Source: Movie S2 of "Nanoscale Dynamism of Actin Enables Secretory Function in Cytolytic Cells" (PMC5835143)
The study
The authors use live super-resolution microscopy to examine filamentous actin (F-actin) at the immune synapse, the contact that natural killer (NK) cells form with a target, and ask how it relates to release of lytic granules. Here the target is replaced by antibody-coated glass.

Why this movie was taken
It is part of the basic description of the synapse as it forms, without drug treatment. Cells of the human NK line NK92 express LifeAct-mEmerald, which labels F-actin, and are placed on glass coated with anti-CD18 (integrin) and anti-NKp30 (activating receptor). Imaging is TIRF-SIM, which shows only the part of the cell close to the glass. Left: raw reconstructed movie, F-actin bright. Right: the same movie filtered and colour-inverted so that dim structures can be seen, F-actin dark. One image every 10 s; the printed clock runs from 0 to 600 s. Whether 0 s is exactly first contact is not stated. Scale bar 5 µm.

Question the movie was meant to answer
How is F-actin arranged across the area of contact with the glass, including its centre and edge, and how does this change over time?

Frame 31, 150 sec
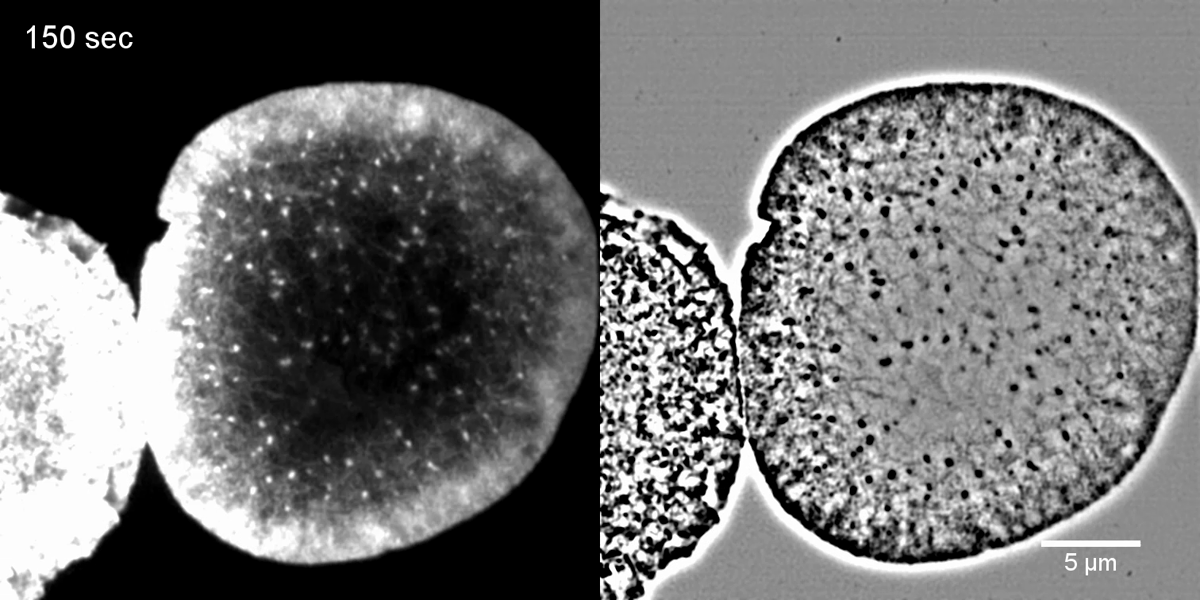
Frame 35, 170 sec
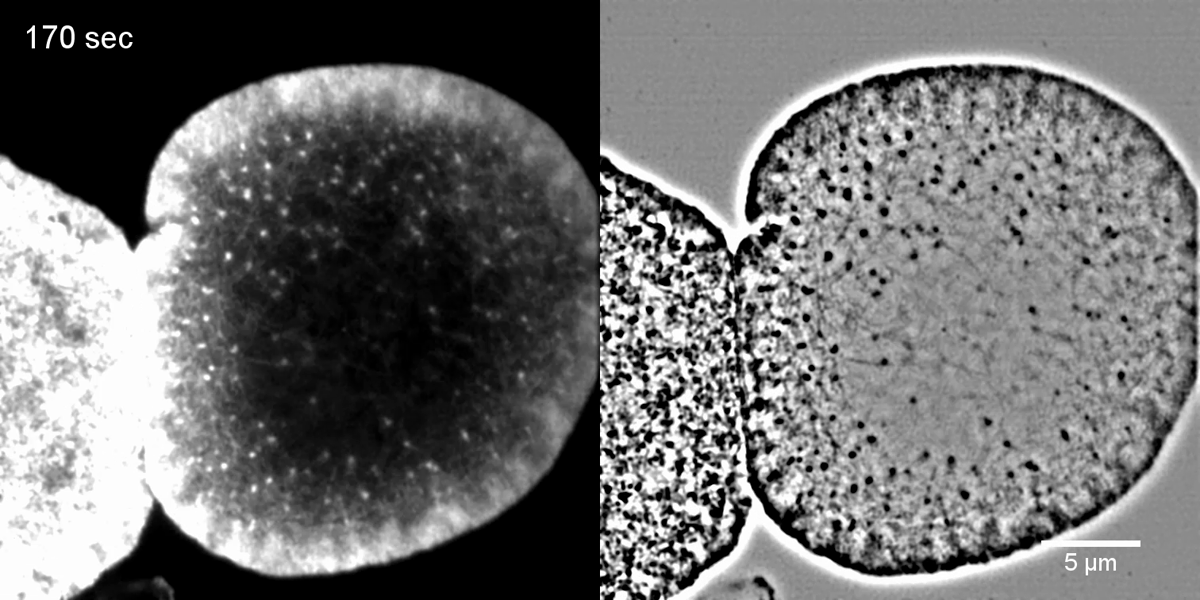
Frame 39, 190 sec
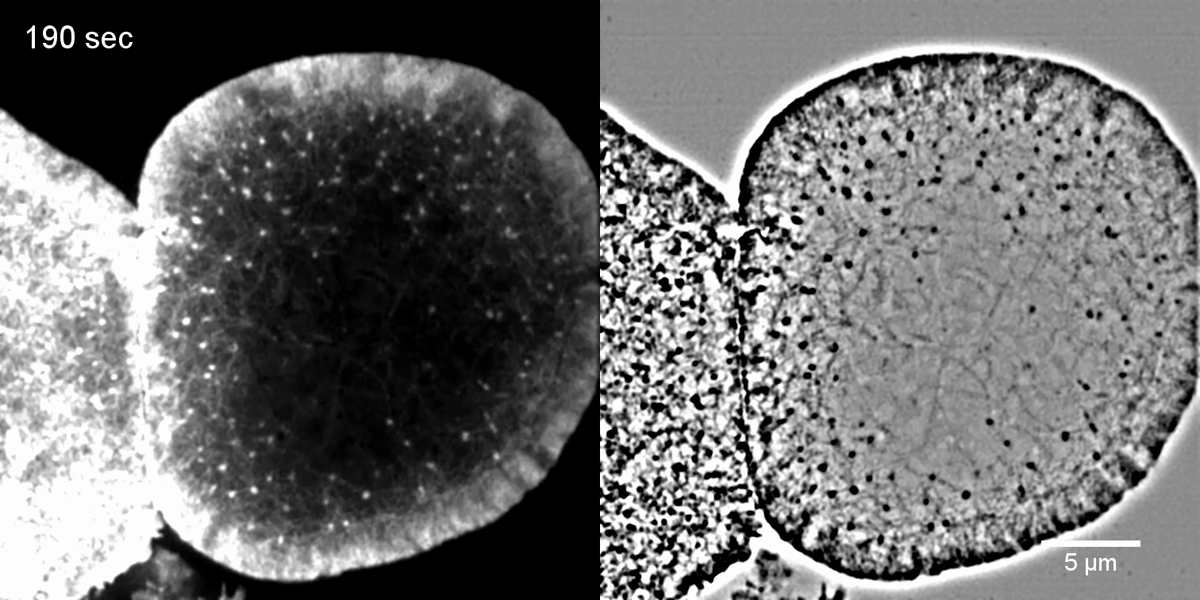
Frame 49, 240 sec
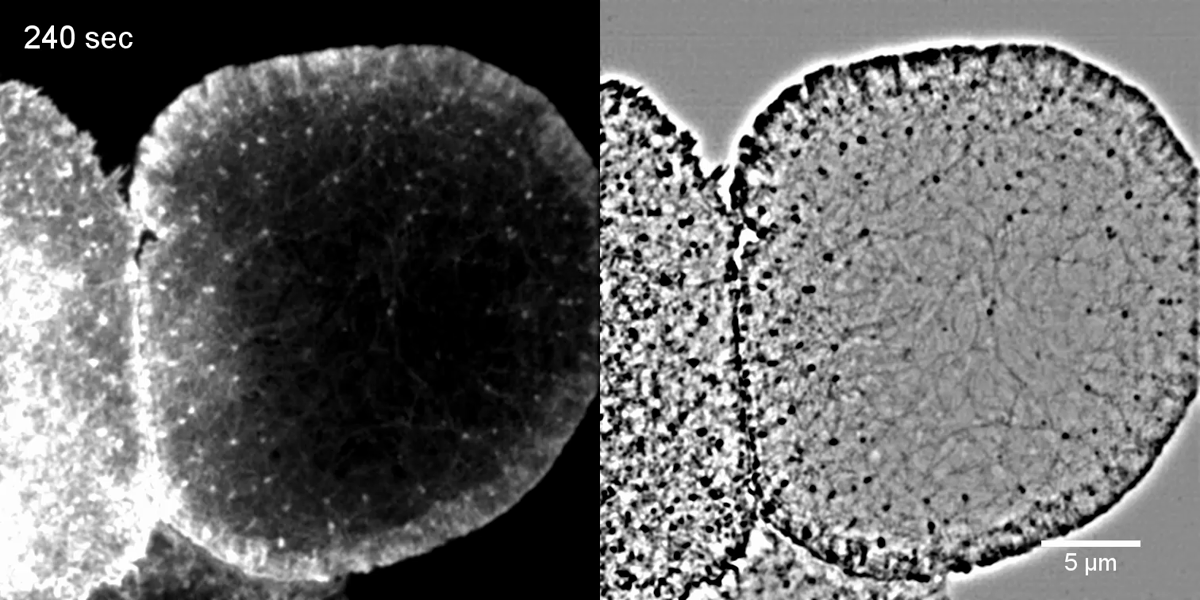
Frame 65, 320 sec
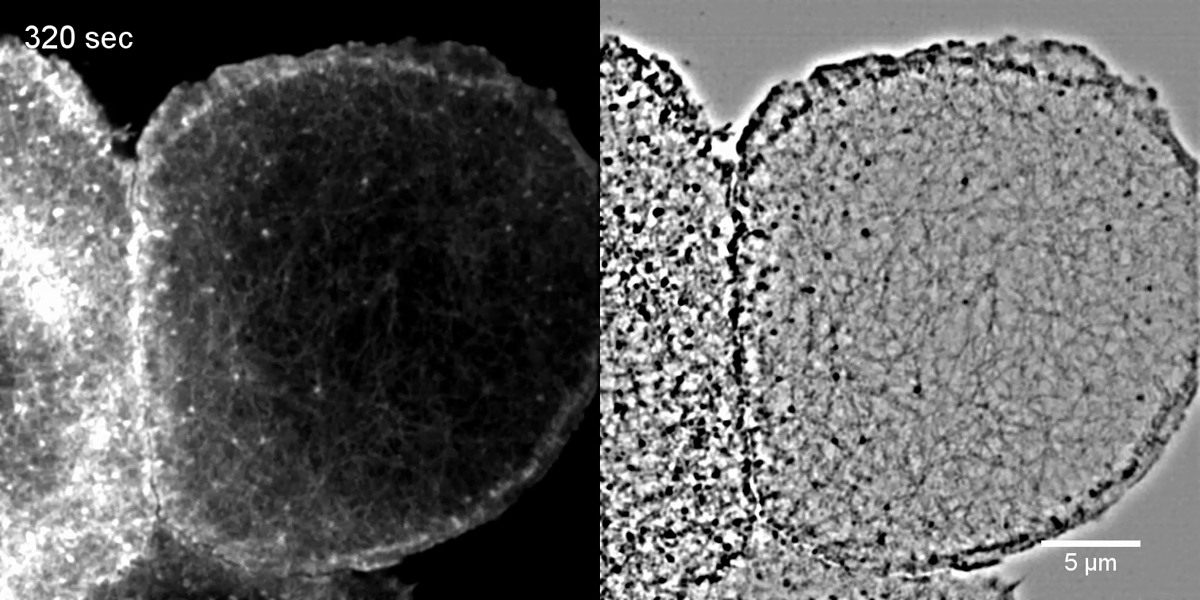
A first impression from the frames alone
A transient central actin blob appears at 220 s where curved strands and an aster are later seen. Seen: at 220 s a diffuse spot, larger and softer than the belt puncta, stands alone in the sparse centre. It is absent in the sampled 200 s and 240 s frames. By eye, conspicuous curved strands pass through almost the same place at 240-250 s, and the star-like focus of 300 s lies there too. The notes describe the asters but not this precursor. Inference: one site may organise the first central mesh. Known: centrosomes can nucleate or gather actin, and the NK centrosome moves to the synapse, so the site could mark centrosome or granule docking. A vesicle fusing, or a membrane bump entering the TIRF layer, could also give a brief soft spot. The co-location is read from contact sheets and needs measurement.

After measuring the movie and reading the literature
Large actin focus flickers at one central spot
In one of one cell filmed as it settled on glass, a fairly large actin spot built up, faded and relit at nearly the same central place while the actin mesh returned; it looks like a big version of the short-lived actin foci the authors describe, and is not shown to organise the mesh.

What fails comes first. The idea that the 220 s blob becomes the centre of a lasting actin star is not supported in the one cell available. Filament convergence at the site is high at 220 and 320 s but mostly ordinary from 240 to 300 s, and the score itself is only moderately sensitive. A second star grows about 6.5 µm away without this precursor. Centrosome, granule and membrane markers were not imaged, so no cause can be tested.

What is seen: as this NK cell spreads, its central actin thins and then refills as a mesh. At one central point signal rises from 200 s, peaks at 220 s and is gone by 250 s while its surroundings stay flat. Sampling is 10 s because frames are duplicated. Drift, saturation and frame-wide flashes do not explain it. The spot is about 0.7 µm wide, twice the median, with the largest integrated signal of 127 spots fitted at 200-320 s. Its width is still below the 95th percentile, and at other times brighter large spots occur in the centre, so it is big but not unique.

The place relights at 270 s and 300-320 s, ranking in the top 1-2% of central positions for 250-300 s, and more strongly than any of 26 other vanished foci. After about 350 s it is ordinary.

The simplest reading is a large, compound actin focus. The source paper describes foci at fibre crossings that appear, vanish, fuse and split, lasting 42 ± 43 s. In one mature cell (mmc7), 28% of 149 vanishing events relit within 30 s against 8% of random dark sites, with the same direction at two other thresholds. Repeat counting and uneven focus density weaken that comparison. Membrane approach remains possible.

A dark curved rod, 1.6-2.1 µm long, ends near the blob. It is deeper than 99% of random segments at 200, 210 and 220 s but not at 230 s, and I placed its ends by hand. It could be an organelle or a fold. CTL centrosomes do reach the TIRF layer when central actin is low, but B-cell centrosomal actin falls on activation.

Figure 1F, the only source figure I opened as an image, is cropped from this place and shows foci at 3:30, 4:00, 4:30 and 5:00, but skips 220 s. What is left as new is relighting of one early site in one cell: a new case of a known kind. HeLa vortices turning into stars are the nearest blob-to-star precedent, on a scale of hours.

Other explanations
(1) Local approach of membrane or cortex into the TIRF layer, about 20%, inferred. For: soft blob next to diffuse haze with a sharp border; the authors report uneven membrane topography. Against: the ring at 25-45 px does not brighten and sharp sub-spots appear. Untested: no membrane marker. (2) Organelle-linked actin (centrosome, granule or other), about 15%, inferred. For: a dark curved rod 1.6-2.1 µm long, trough about 40% of its flanks, deeper than 99% of random segments at 200, 210 and 220 s (3 of 4 time points measured), ending near the blob at 210-220 s; CTL centrosomes enter TIRF while central actin is low. Against: at 230 s the rod is not deeper than random (0.9 against a 95th percentile of 1.5); its ends were hand-placed, and hand-picking favours it over random segments; automatic tracing did not follow it in most frames; centrosomal F-actin falls on activation in B cells. (3) SIM or display artefact, about 5%. Against: several separate time points, no saturation, negligible drift.

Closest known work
Nearest: PMC5835143 (source; opened): the same NK foci, lifetimes, fibre nodes, fusion and splitting. Left as new: measured relighting of one early central site in one cell, and an unexplained dark rod beside it. PMC5316839 (opened): HeLa actin vortices of about 500 nm turn into stars and asters through Arp2/3; nearest blob-to-star precedent, but hours rather than seconds and another cell type. PMC4355629 (opened): WASP/Arp2/3 foci form de novo at TCR engagement sites in T cells. PMC4448150 (opened): CTL centrosome appears in TIRF when central actin is reduced, then actin recovers. PMC4802043 (opened): B-cell centrosomes nucleate actin asters in vitro, less after activation. Openings of abstracts only: PMC3172219, PMC3172191 (NK mesh and granule docking), PMC6405992 (mast-cell cortex reassembly).

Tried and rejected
Aster scoring did not support a continuous aster at the site and detected a visible star only moderately; a first version crashed. Automatic dark-ridge segmentation traced the rod by eye only at 190 s and otherwise mostly other dark gaps. The rod profile at 230 s was not above random. Spot-size fits in mmc7 and mmc8 were dominated by background or pinned at limits and are not used, so I cannot say whether blobs this large occur there. The CK666 movie was not measured, so Arp2/3 dependence of this kind of blob was not tested. A density-matched relighting null was not run.

